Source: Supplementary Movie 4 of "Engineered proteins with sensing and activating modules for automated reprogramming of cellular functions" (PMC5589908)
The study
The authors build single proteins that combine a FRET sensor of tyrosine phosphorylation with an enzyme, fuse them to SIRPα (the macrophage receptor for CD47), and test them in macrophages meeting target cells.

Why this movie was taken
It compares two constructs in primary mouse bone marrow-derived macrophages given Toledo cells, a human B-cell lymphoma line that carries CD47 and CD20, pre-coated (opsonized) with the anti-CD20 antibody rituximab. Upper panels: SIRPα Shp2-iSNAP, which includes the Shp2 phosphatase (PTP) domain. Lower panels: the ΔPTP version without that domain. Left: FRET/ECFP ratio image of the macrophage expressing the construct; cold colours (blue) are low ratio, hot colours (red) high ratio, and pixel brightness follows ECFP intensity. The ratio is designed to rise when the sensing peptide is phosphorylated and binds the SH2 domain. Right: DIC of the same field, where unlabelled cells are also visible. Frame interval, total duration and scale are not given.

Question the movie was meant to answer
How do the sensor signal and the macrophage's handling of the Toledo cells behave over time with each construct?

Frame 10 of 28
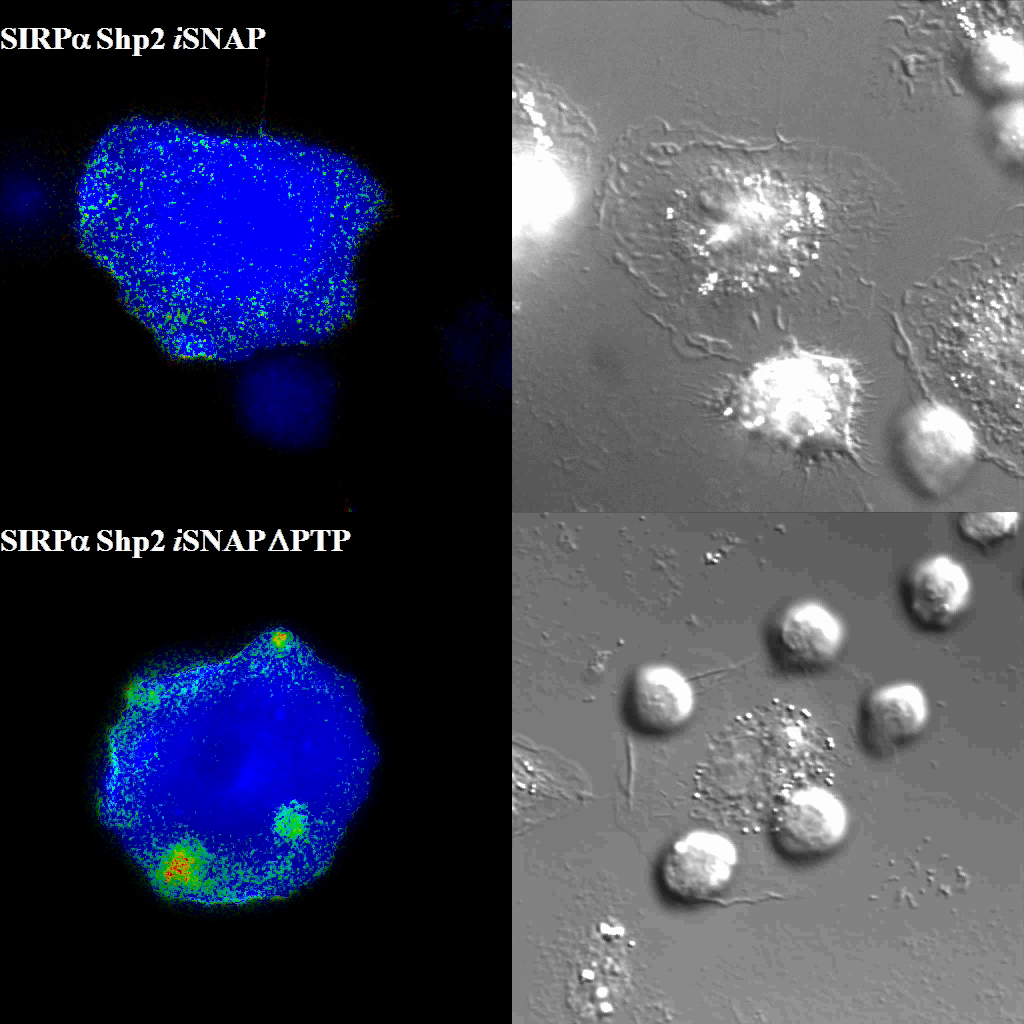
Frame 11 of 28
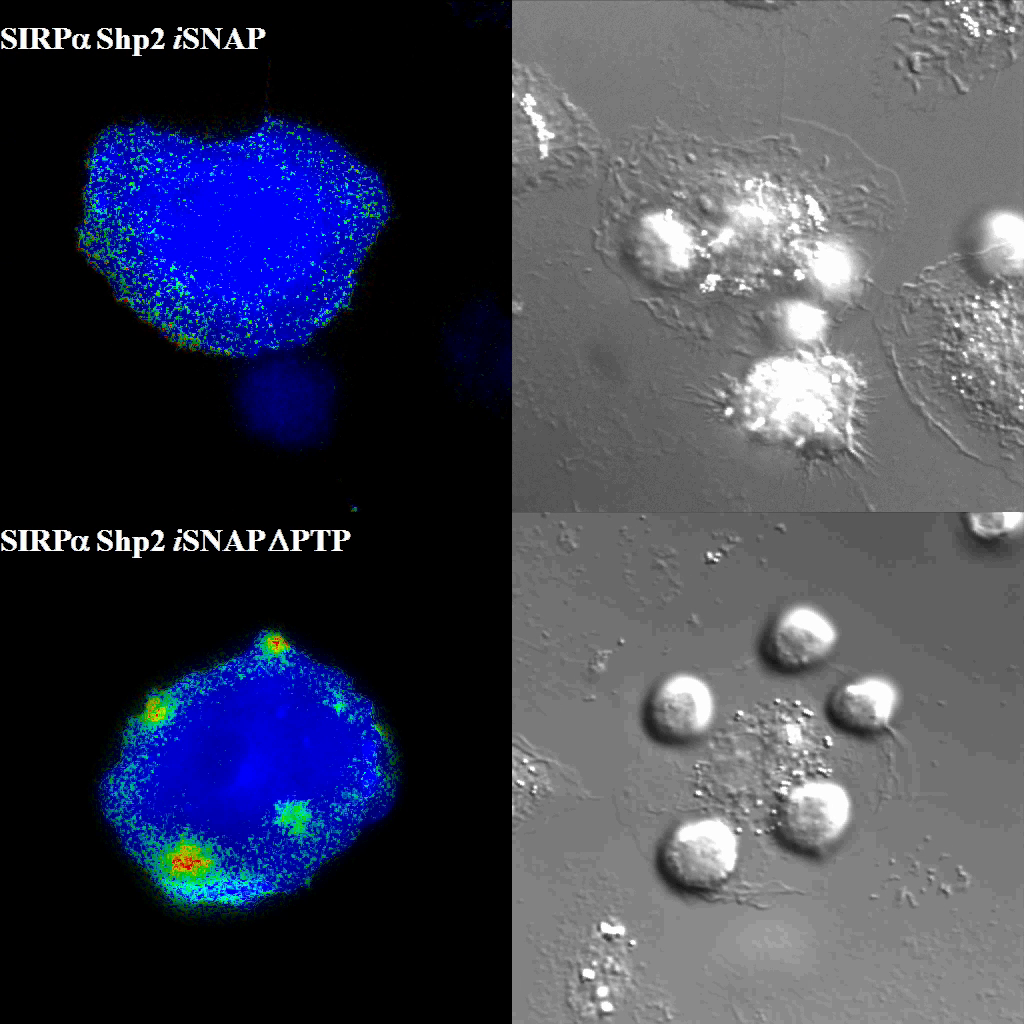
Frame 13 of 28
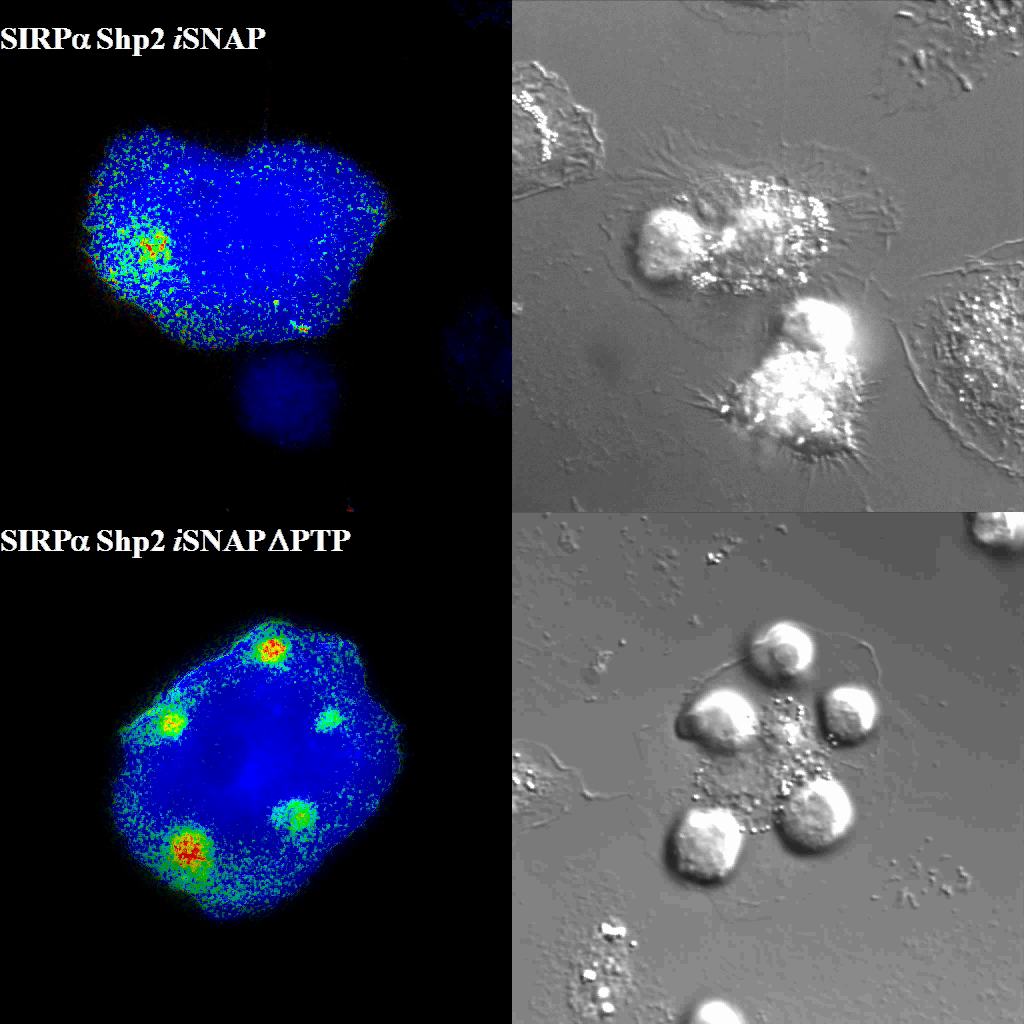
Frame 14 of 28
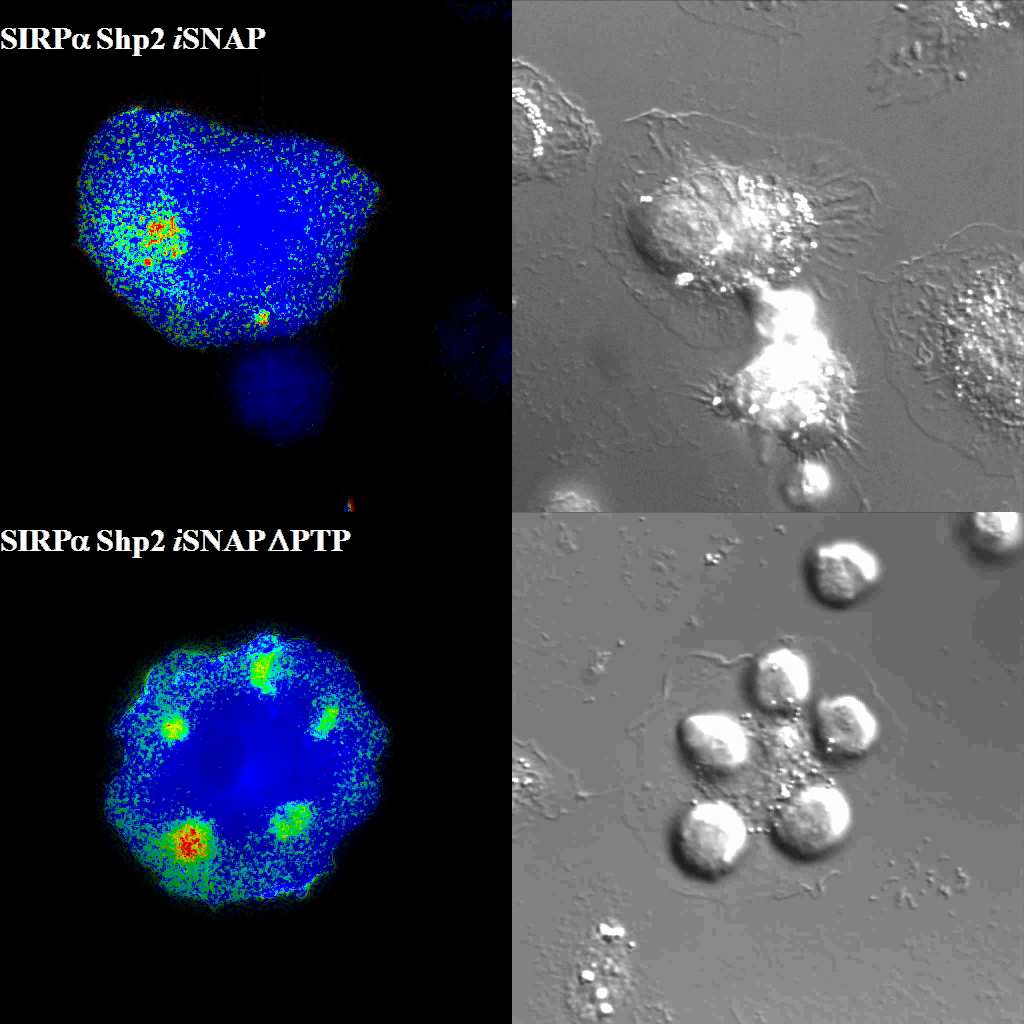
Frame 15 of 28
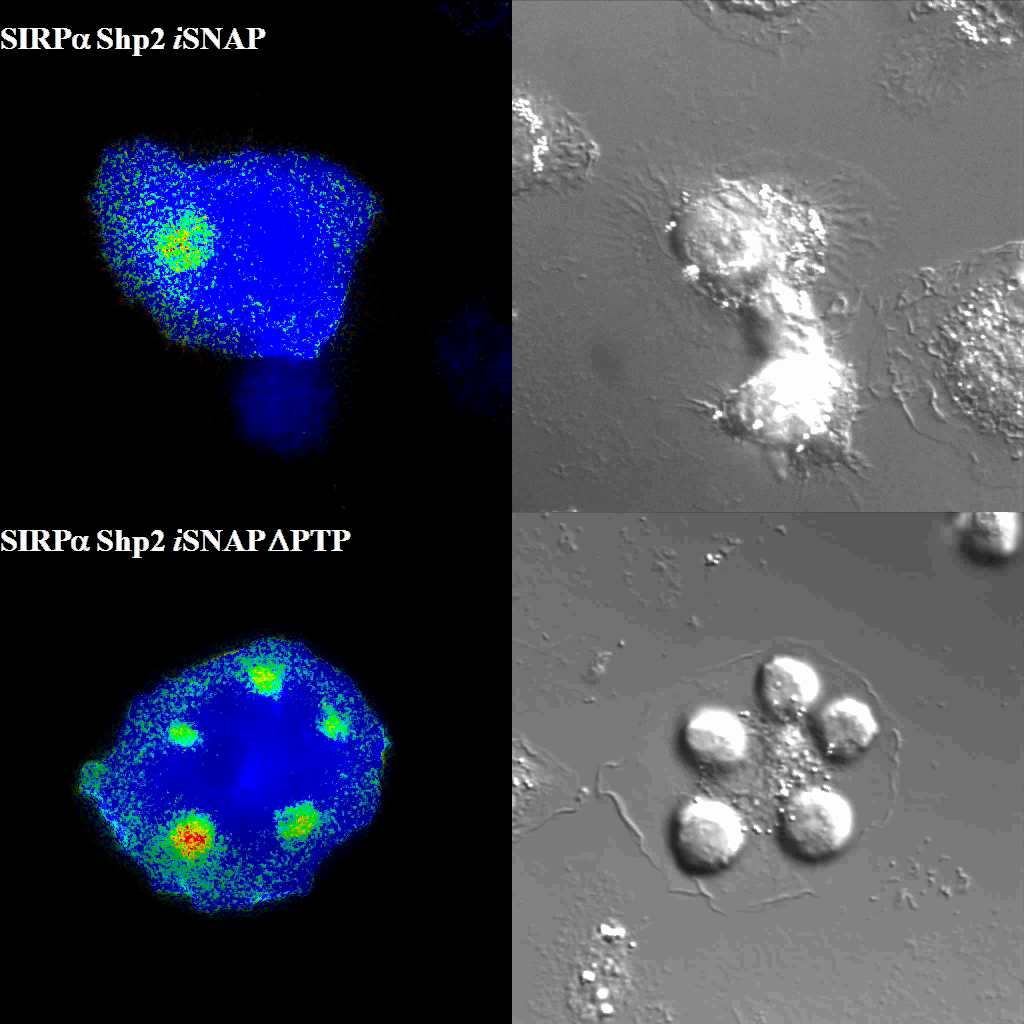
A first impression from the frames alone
Bound targets are gathered into a ring without being engulfed. In the frames, contacts that begin at the margin travel inward with their patches and stop around the granule-rich centre, where all five targets remain raised spheres. The contact already beside the granules barely moves. Inference: receptor coupling to retrograde actin flow or myosin may still work while cup extension or closure fails, so capture, transport and engulfment might be separable steps. Early movement also coincides with lamella advance past the targets, so part of the apparent inward motion is the edge moving outward.

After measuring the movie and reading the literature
Uneaten lymphoma cells are carried inward, then parked
In one macrophage carrying the sensor without its phosphatase part, four of six attached antibody-coated lymphoma cells were carried several micrometres inward toward the granule-rich centre and stopped there, apparently still uneaten by the last frame.

What could not be tested comes first. There is no actin or myosin label, no inhibitor, no closure assay, and no trackable unbound cell to serve as control. The motor and the reason for failed uptake are therefore open.

What is seen is clear in one cell. Six rituximab-coated lymphoma cells attach to the ΔPTP macrophage. After correction for small drift, four of the six move inward by 23-48 pixels on their sensor patches, about 3-6 µm. One landed beside the granules and moves 7 pixels; the last, arriving at frame 21-22, moves about 3. The first five end 67-80 pixels from the granule centre and stay, forming the ring. For the four movers the cell edge does not advance along the same rays, so the first reader's worry about lamella advance does not hold for them; it does hold for the contact beside the granules.

By eye none of the six is engulfed by the last frame. The numbers behind this are weaker: DIC saturation holds or rises in three targets but falls in two, and shallow cups cannot be excluded.

Whether inward carriage belongs to the mutant is undecided. In the full-construct cell the target's patch also moves inward, but mostly after the target has flattened at frame 14, so that may be movement of a phagosome. Red cells in Movie 3 shift toward the nucleus and are engulfed, by eye only. Movie 2 beads move inward with a shrinking cell. The FF-mutant stills show no obvious travel.

The likeliest account is that surface-bound targets ride rearward cortical actin flow and are not closed over, at about 55%. The chief rival, about 30%, is that stalled cups draw the targets in, which would make the movement part of attempted engulfment. The review I opened describes both ingredients. A detached-Dictyostelium abstract warns that surface particles need not follow cortical flow. Five targets on one cell could also be an overload, and the paper's population data show reduced rather than absent uptake in ΔPTP cells.

The paper reports failed engulfment and sustained signal and prints stills of this very cell in Supplementary Fig. 11, where the ring is visible, without mentioning the movement. I found no printed report of the same behaviour, but three relevant papers could not be opened.

The claim that remains is narrow: in one cell, four of six bound targets were carried inward and were still uneaten at the end. A test needs matched target numbers in full, ΔPTP and untransfected macrophages, labelled actin, inhibitors, and an outside-only stain.

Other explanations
1) Stalled or partial cups pulling targets inward, by cortical tension or unfinished engulfment, so transport is not a separate step: not excluded, no z information, the BR patch becomes ring-like in frames 22-24; about 30%.
2) Rolling or settling of spheres: explains part of the larger DIC shift, not patch movement of 3-6 µm; about 5%.
3) Edge spreading under stationary targets: rejected for the four movers (substrate-referenced patches moved; their edges did not advance), true for BR; under 5% as main cause.
4) Drift or whole-cell movement: rejected, debris drift at most 10 px and common to all, targets move in different directions; under 2%.
The remaining few percent are unspecified causes. Two further questions concern cause or specificity and overlap with the above: overload by five targets rather than ΔPTP, not excluded with one cell; movement peculiar to ΔPTP, about 15%, since the only comparison cases (one full-construct target; two RBCs in Movie 3, by eye) end in engulfment and are not clean surface transport.

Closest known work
Nearest opened outside the source: PMC7304309 (review, selected passages). Same: cortical tension 'effectively pulls the target particle inward', cups can stall before the widest point, retrograde flow couples to bound integrins. Differs: no CD47/SIRPα target carried laterally and parked in the passages read. Left as new: only the measured inward carriage of uneaten CD47-bearing targets in one ΔPTP cell.
PMC5589908 (source, opened): same cell, failed engulfment and sustained FRET; movement not described.
PMC7948798 (opened, passages): live RBC uptake by ruffles, cups and sinking, one particle uningested after protrusion retraction; no parking described there.
PMC8044391 (opened, passages): integrin-actin clutch in phagocytosis.
PMC2912367, PMC8318000, PMC12849310: abstracts only. The first two: centripetal flow at lymphocyte synapses; the third: surface particles NOT moved by cortical flow in detached Dictyostelium, which counts against assuming the motor.
PMC6858589, PMC2265407, PMC5427277: could not be opened. From memory only, a lead: centripetal transport of surface particles is long known.

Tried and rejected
Lamella advance as the source of apparent motion: rejected for the four movers, holds for BR. Drift: rejected. Movie 2 beads as a repeat: rejected, cell mask shrinks 19751 to 17418 px and no off-cell control survived. Upper cell as a clean comparison: withdrawn; its drift check was weak (correlation 0.34-0.56) and its target patch moved only x 144 to 152 px up to flattening at frame 14, then 152 to 205 by frame 21. My earlier statement that the upper target moves at a similar pace is dropped: about 61 px in 8 frames against about 52 px in 11 for BL, in different states. TL sphere track at frame 14 is an error.

